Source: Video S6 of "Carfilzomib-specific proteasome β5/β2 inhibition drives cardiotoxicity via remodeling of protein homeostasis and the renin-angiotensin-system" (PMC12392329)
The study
The authors expose mouse and human heart muscle cells, and living mice, to the myeloma drugs bortezomib or carfilzomib, which block different subunits of the proteasome, and measure contraction, heart rate, proteins and metabolites.

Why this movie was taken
It belongs to a set of before/after pairs for solvent (DMSO), bortezomib and carfilzomib. This one should be the recording after 1 h with carfilzomib (2,500 nM, the high dose). The cells are cardiomyocytes isolated from 1- to 3-day-old BALB/c mouse pups, grown 3-4 days on laminin into a confluent layer that beats spontaneously. Single greyscale transmitted-light view; no fluorescent marker is described. Videos were recorded for 10 s at 60 frames per second and used to extract motion vectors (contraction and relaxation velocity, µm/s). The file has 75 frames; their real spacing is not given. No clock or scale bar is visible in the two frames seen.

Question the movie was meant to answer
How, where and how fast does the cell layer move after 1 h in the drug, for comparison with the recordings before treatment and with the other treatments?

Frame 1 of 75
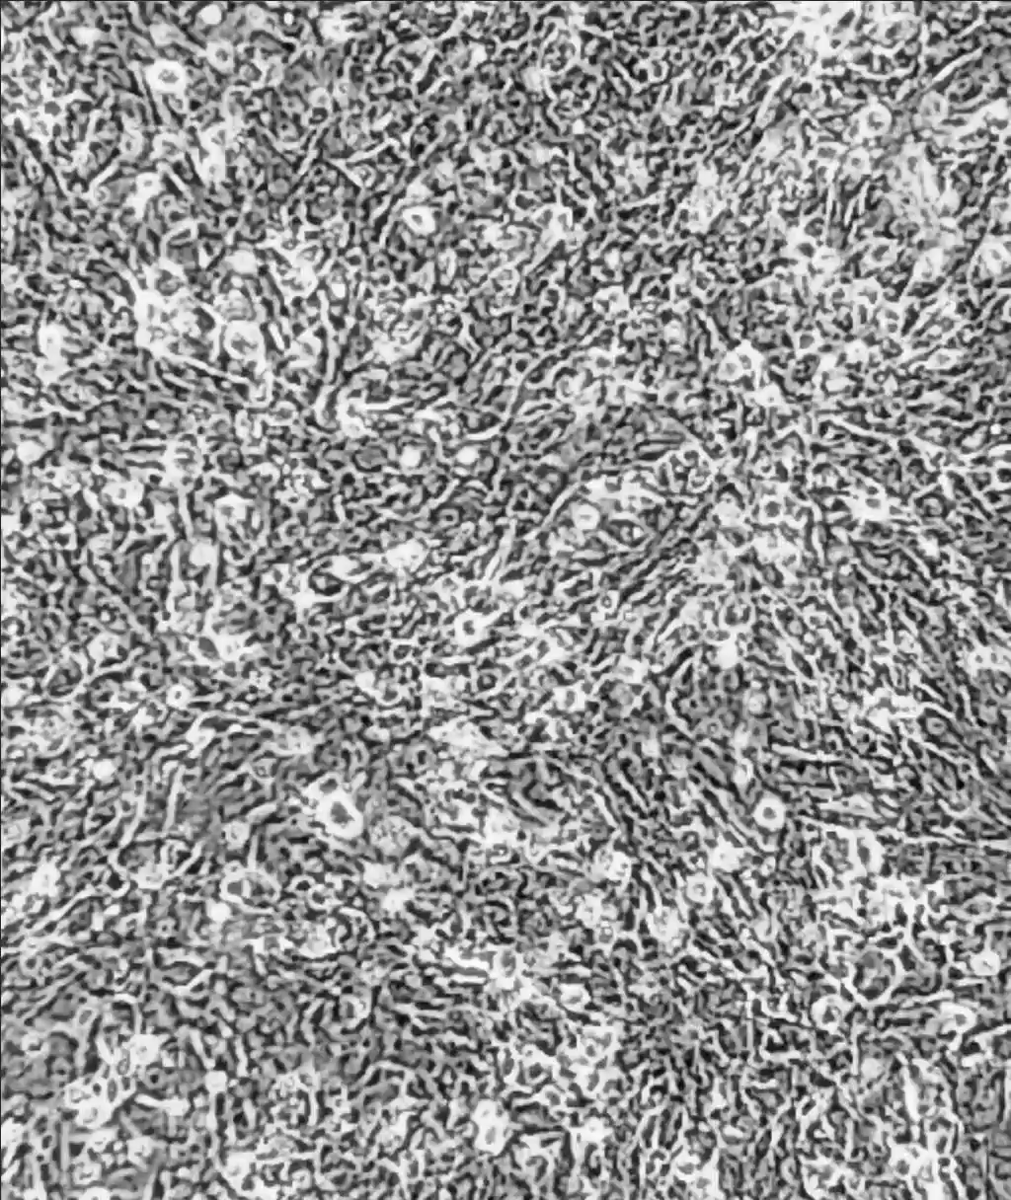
The sheet is a network of neonatal mouse heart muscle cells that normally paces itself and pulls on the laminin beneath it. In such cultures generally, spontaneously depolarizing cells fire action potentials that spread to neighbours through gap junctions. Calcium entering through L-type channels releases more from the sarcoplasmic reticulum, troponin binds it, and myosin shortens the sarcomeres; calcium removal by SERCA and the sodium-calcium exchanger then lets the cells relax. Adherens junctions and desmosomes pass the force sideways, so movement at one spot reflects both local shortening and tugging by neighbours.

Carfilzomib irreversibly blocks the proteasome's β5 subunit first. A 1 h exposure is β5-selective only at about 30-100 nM, and higher doses also hit β2 and β1 [PMC8773591], so the 2,500 nM expected here probably inhibits several subunits at once. The recording asks how the sheet then contracts and relaxes. One hour is short for wholesale turnover of sarcomere proteins, so an early change would more likely involve signalling, calcium handling or energy supply; that is my guess.

Here the layer is still confluent, with no obvious gaps or retraction. Elongated textures run together in local patches that change direction across the sheet, so the cells probably pull along several axes. Scattered bright, rounded bodies are probably loosely attached or dying cells, common in these preparations and not by themselves evidence of toxicity. A single still cannot show whether the cells are contracting or at rest.

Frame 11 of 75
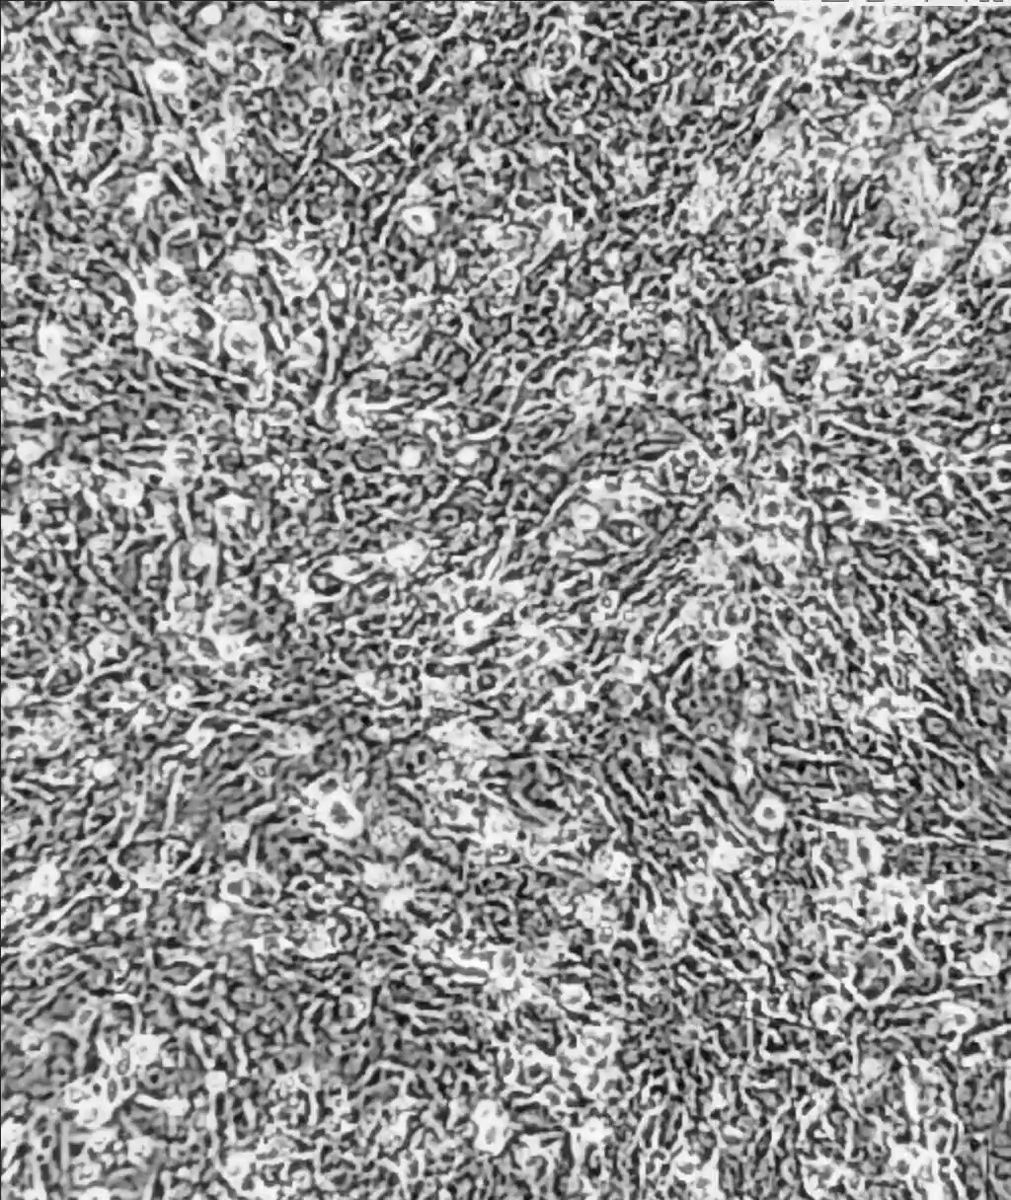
The sheet shows no beat over this interval. The cells keep their positions and shapes, the rounded bodies stay fixed relative to the elongated cells around them, and no patch shortens and then recoils.

This is already a little longer than an ordinary rest. The five companion recordings, which by file order are the pre-treatment, solvent and bortezomib sheets, beat every 16-22 file frames and lie nearly still for only about 2-8 frames between beats, so ten quiet frames should have caught part of a contraction if the frames are spaced alike. At 60 frames per second the ten frames last about 0.17 s; if the file spans the full 10 s, they last about 1.3 s and the contrast is greater. A modestly slowed rhythm, arrest, or contractions too small to detect would look the same so far, and so short a stretch cannot be attributed to carfilzomib. The layer remains attached and confluent, so the cells have not visibly detached or retracted.

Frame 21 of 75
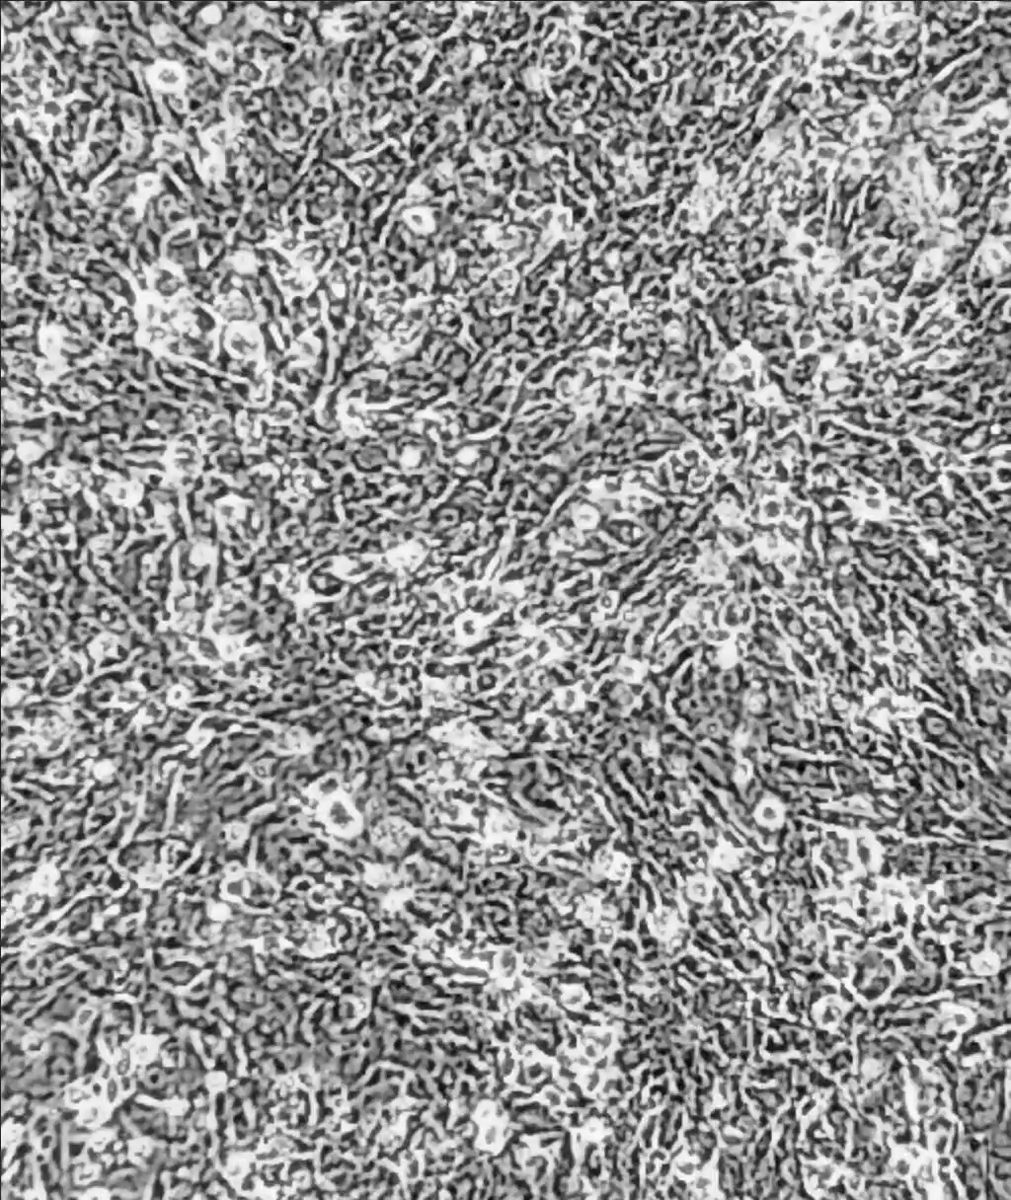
The sheet still shows no beat. The elongated cells and the rounded bodies attached among them keep their spacing throughout, and no patch draws together and recoils. Small local differences in texture do not form a directed displacement, so they cannot be read as weak contraction.

The quiet now covers twenty frame intervals, about one whole beat cycle of the companion recordings if the frames are spaced alike: about 0.33 s at 60 frames per second, or about 2.7 s if the file spans the full 10 s. Either way this sheet has skipped the contraction those sheets would have made, which points to slowed firing, arrest or contractions too small to detect. Stillness cannot separate cells that are not firing from cells that fire and cycle calcium but generate too little force to move the layer. The unchanged cell outlines give no sign of a progressive, sustained contracture during this interval.

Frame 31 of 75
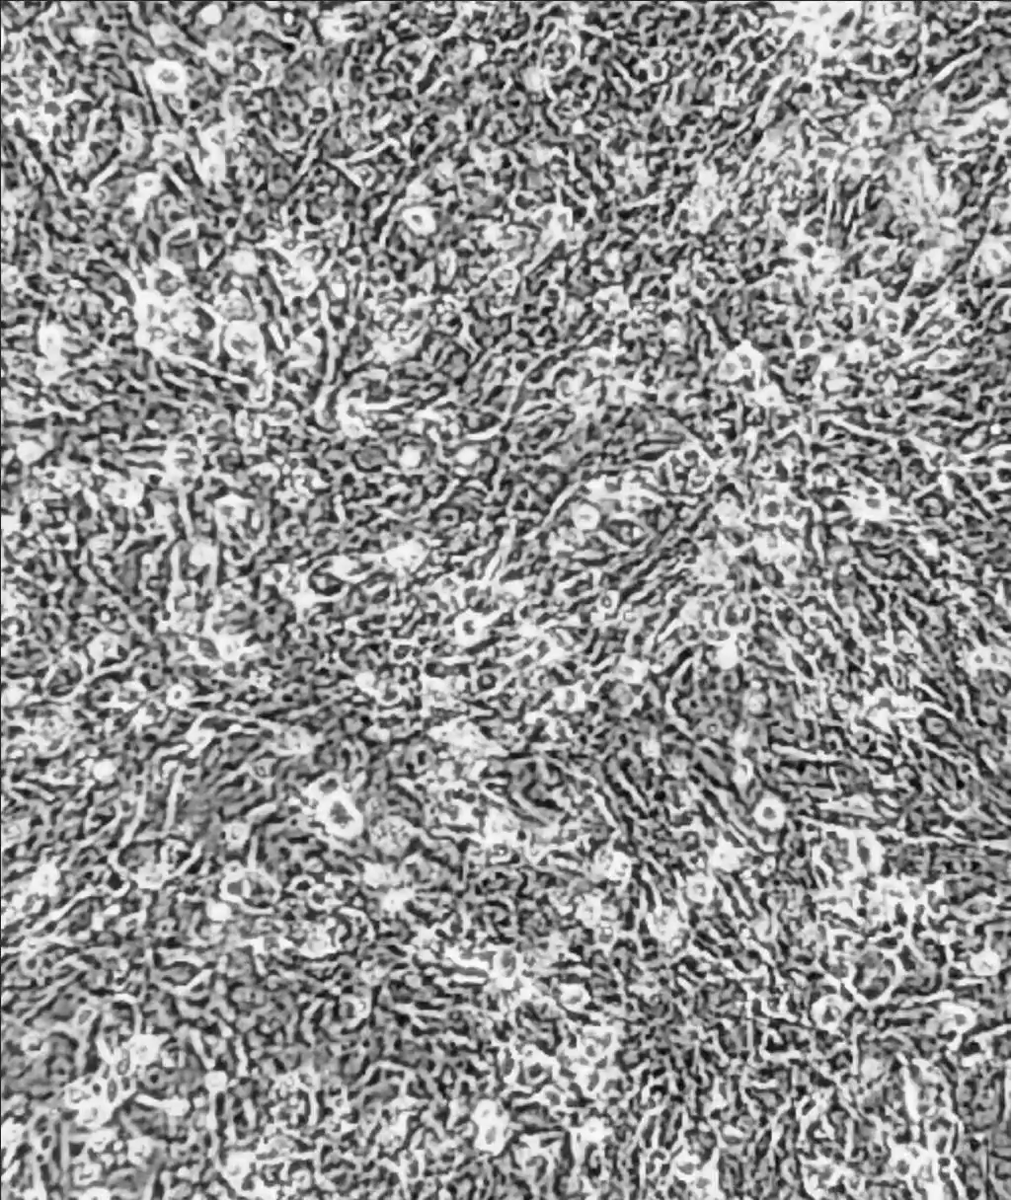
The sheet again shows no beat. The elongated cells, the large bright-rimmed body and the smaller rounded bodies beside it keep their spacing, and no patch shortens and recoils. The cells also hold their resting positions, so a slow relaxation from an earlier contraction is unlikely to be under way. One spot about as wide as a small cell, beside a small round body a few body-widths from the large one, does gradually change texture. The change is one-way and pulls on no neighbours, so it is not a beat; it may be a loosely attached cell or debris settling, or partly image compression.

Thirty frame intervals have now passed, about one and a half to two beat cycles of the companion sheets if the frames are spaced alike. That is about 0.5 s at 60 frames per second, or about 4 s if the file spans the full 10 s. Arrest, much slower pacing or very weak force therefore fits better than a normal rhythm. The frames cannot tell failed firing from failed calcium release or force production.

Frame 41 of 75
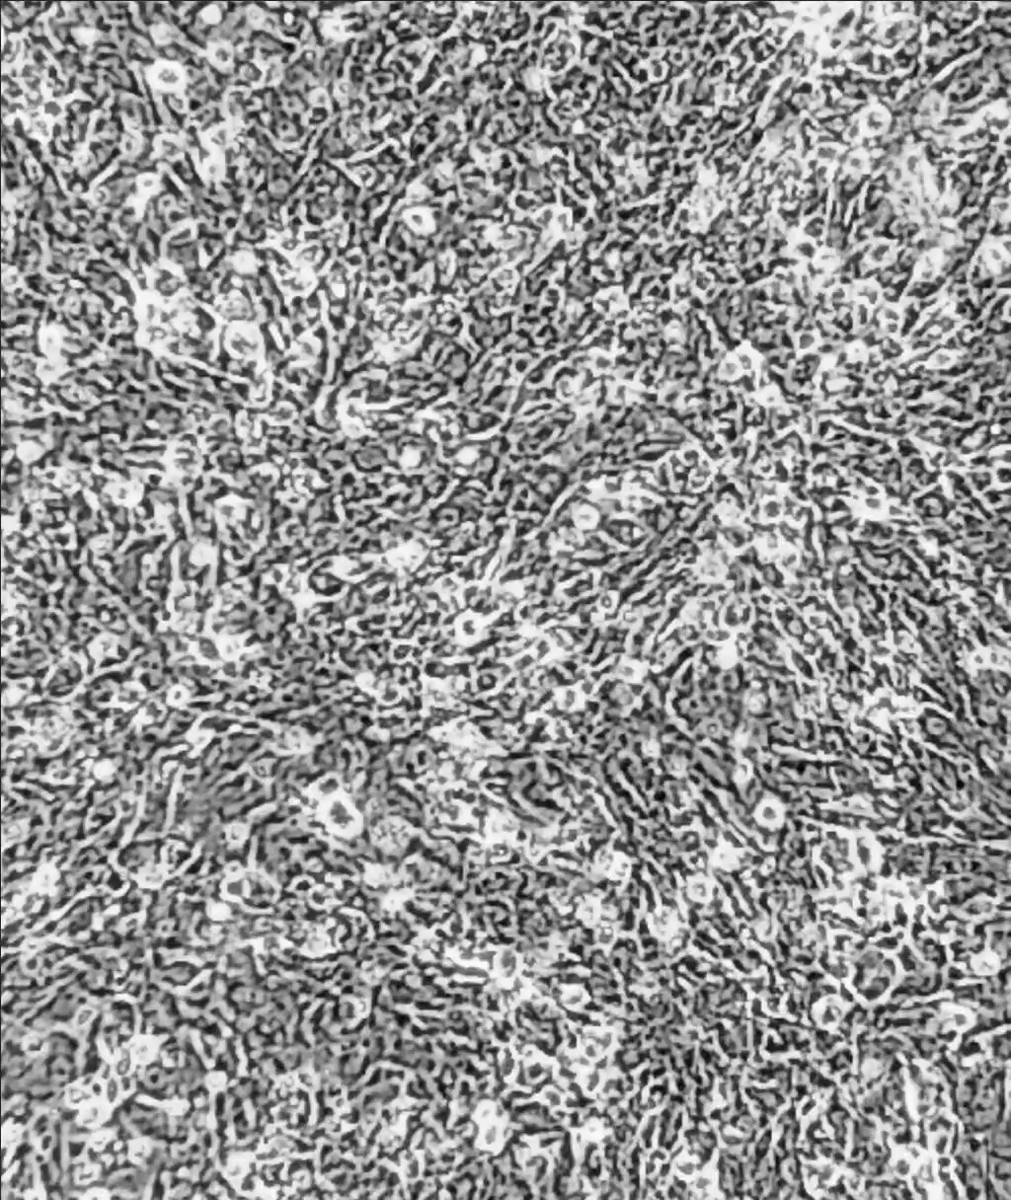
The sheet stays mechanically quiet: no patch shortens or recoils, and the elongated cells keep their spacing from the large bright-rimmed body and its smaller neighbours. No region twitches on its own either, so the frames give no sign of uncoordinated local beating, as might appear if gap-junction coupling had failed while individual cells kept firing strongly. The cell-sized spot beside the small round body goes on changing slowly, still without moving its neighbours.

Forty frame intervals have now passed, about two beat cycles of the companion sheets: about 0.67 s at 60 frames per second or about 5.3 s if the file spans the full 10 s. Arrest, very slow pacing or force too weak to see is therefore more likely than an ordinary pause. The cells also hold their positions without creeping shortening, which argues against a developing calcium-overload contracture, though a steady tension already present would be invisible. Which step has failed, and whether carfilzomib is the reason, remains open.

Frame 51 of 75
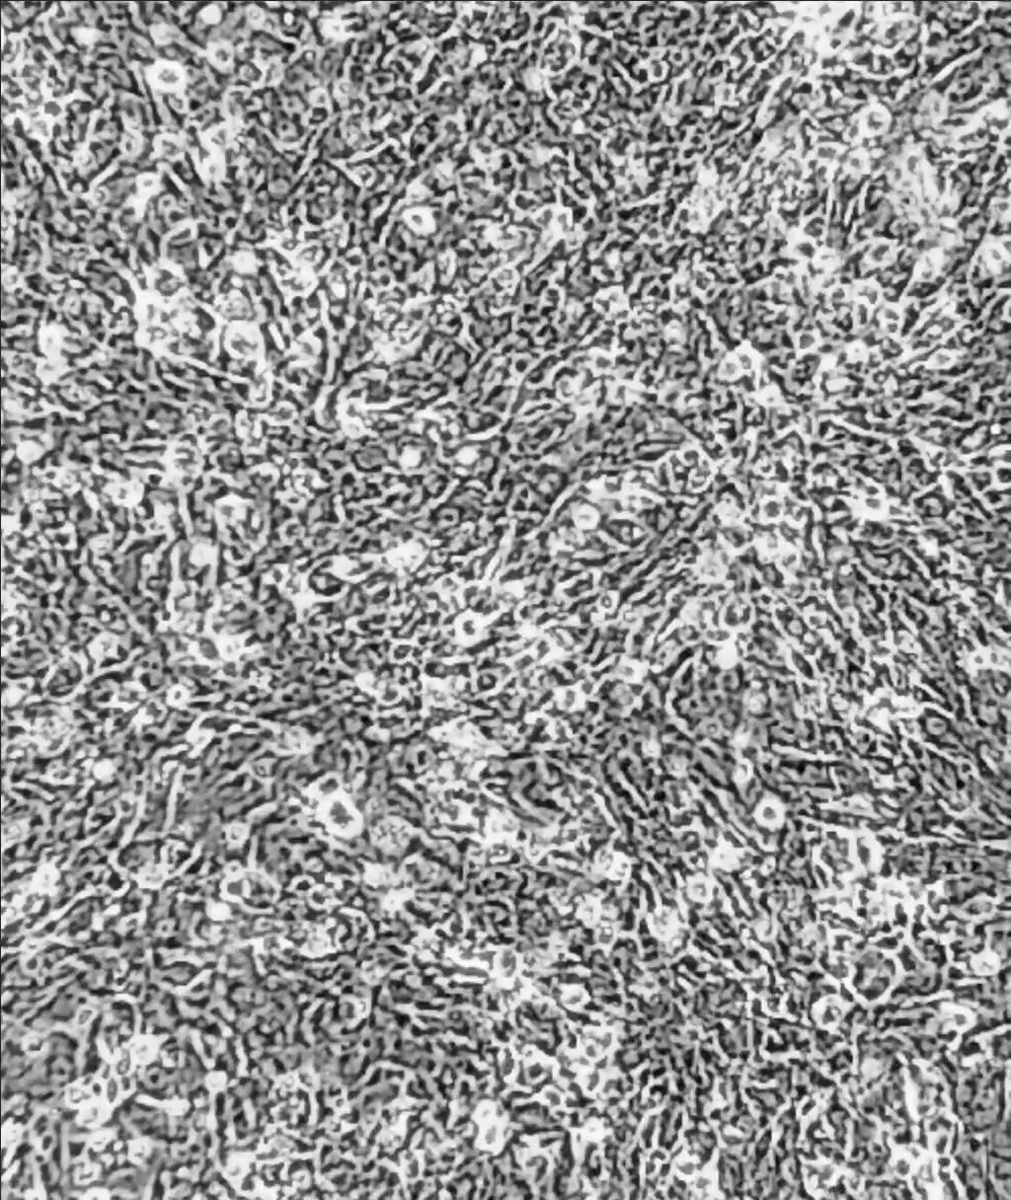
The sheet remains mechanically quiet, with the first faint hint of local movement. The elongated cells and the large bright-rimmed body keep their spacing. At frame 50 a single tiny motion vector, the arrow the analysis draws where it detects displacement, appears at one spot a few body-widths from that body and drops to a trace by the next frame. In the companion recordings a beat covers the field with several hundred such arrows, so one arrow is no propagated contraction; a small isolated movement or detection noise fits better. The spot beside the small round body continues its slow, one-way change. Because the layer is continuous, a strong beat just outside the view should tug on cells at its edges through their junctions. No such passive displacement appears, so the stillness probably extends somewhat beyond the imaged patch.

Fifty frame intervals have now passed, about two and a half to three companion beat cycles: about 0.83 s at 60 frames per second or about 6.7 s if the file spans the full 10 s. Arrest, very infrequent firing or force too weak to see remains the best reading. The cells stay attached without visible rounding up or retraction, so cell loss does not explain the missing beat.

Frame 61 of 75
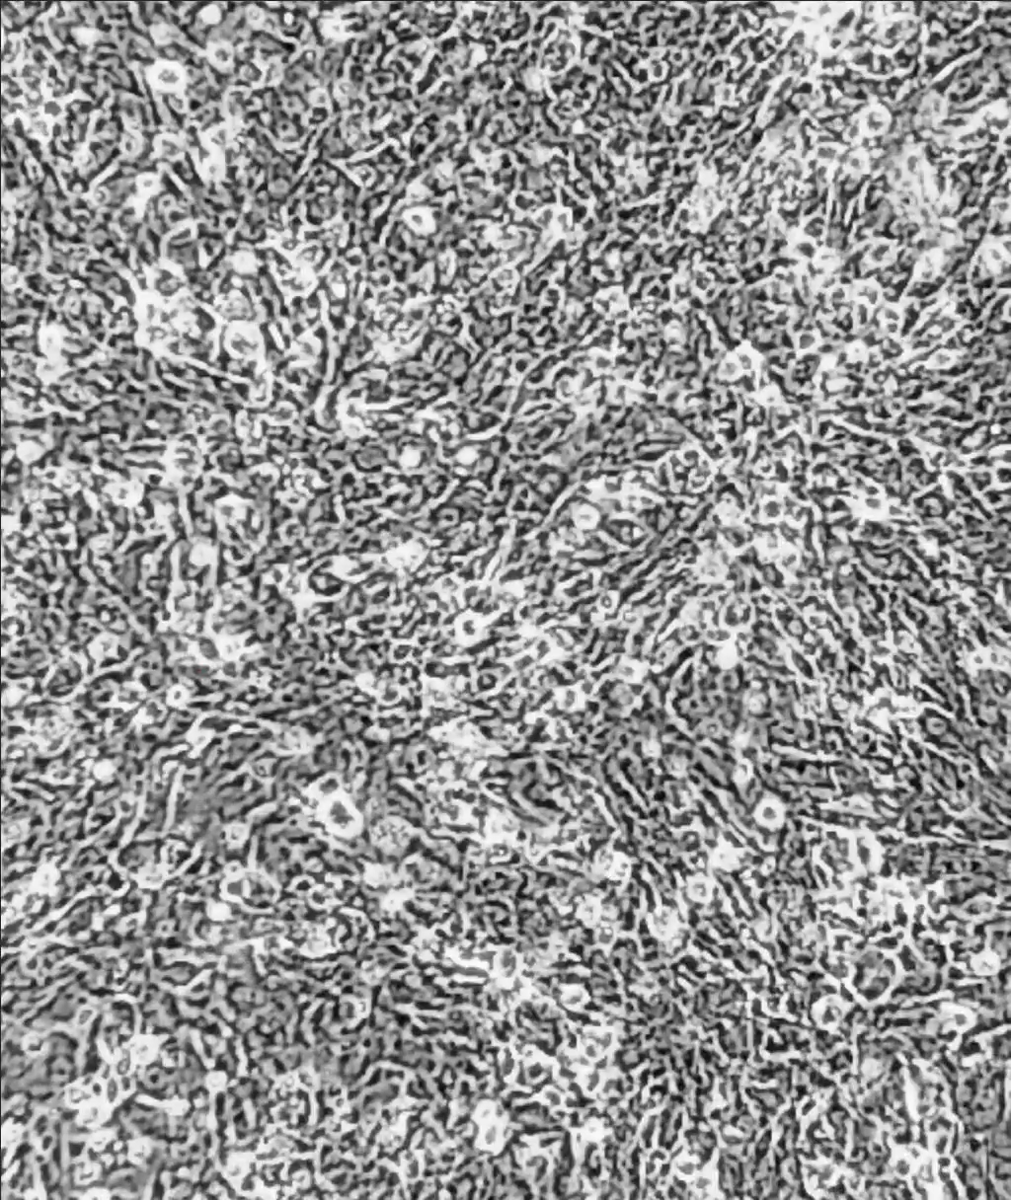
The sheet shows no beat. The large bright-rimmed body, its smaller neighbours and the elongated cells around them keep their spacing, no patch shortens and recoils, and no new motion vector appears; only the fading trace of the one at frame 50 persists. The slowly changing spot beside the small round body still draws nothing along with it.

Sixty frame intervals have now passed, about 1 s at 60 frames per second or about 8 s if the file spans the full 10 s. The companion sheets would have beaten about three times even on the shorter reading, since their 16-22-frame cycle then lasts only about 0.26-0.37 s. A contraction like theirs would not fit unnoticed between successive frames, because each occupies most of the cycle. Very slow firing, arrest, or force too weak to move the layer is therefore much more likely than a long normal pause.

The cells' unchanged positions and attachment suggest that any failure lies in excitation, calcium cycling or force production rather than in visible loss of the layer.

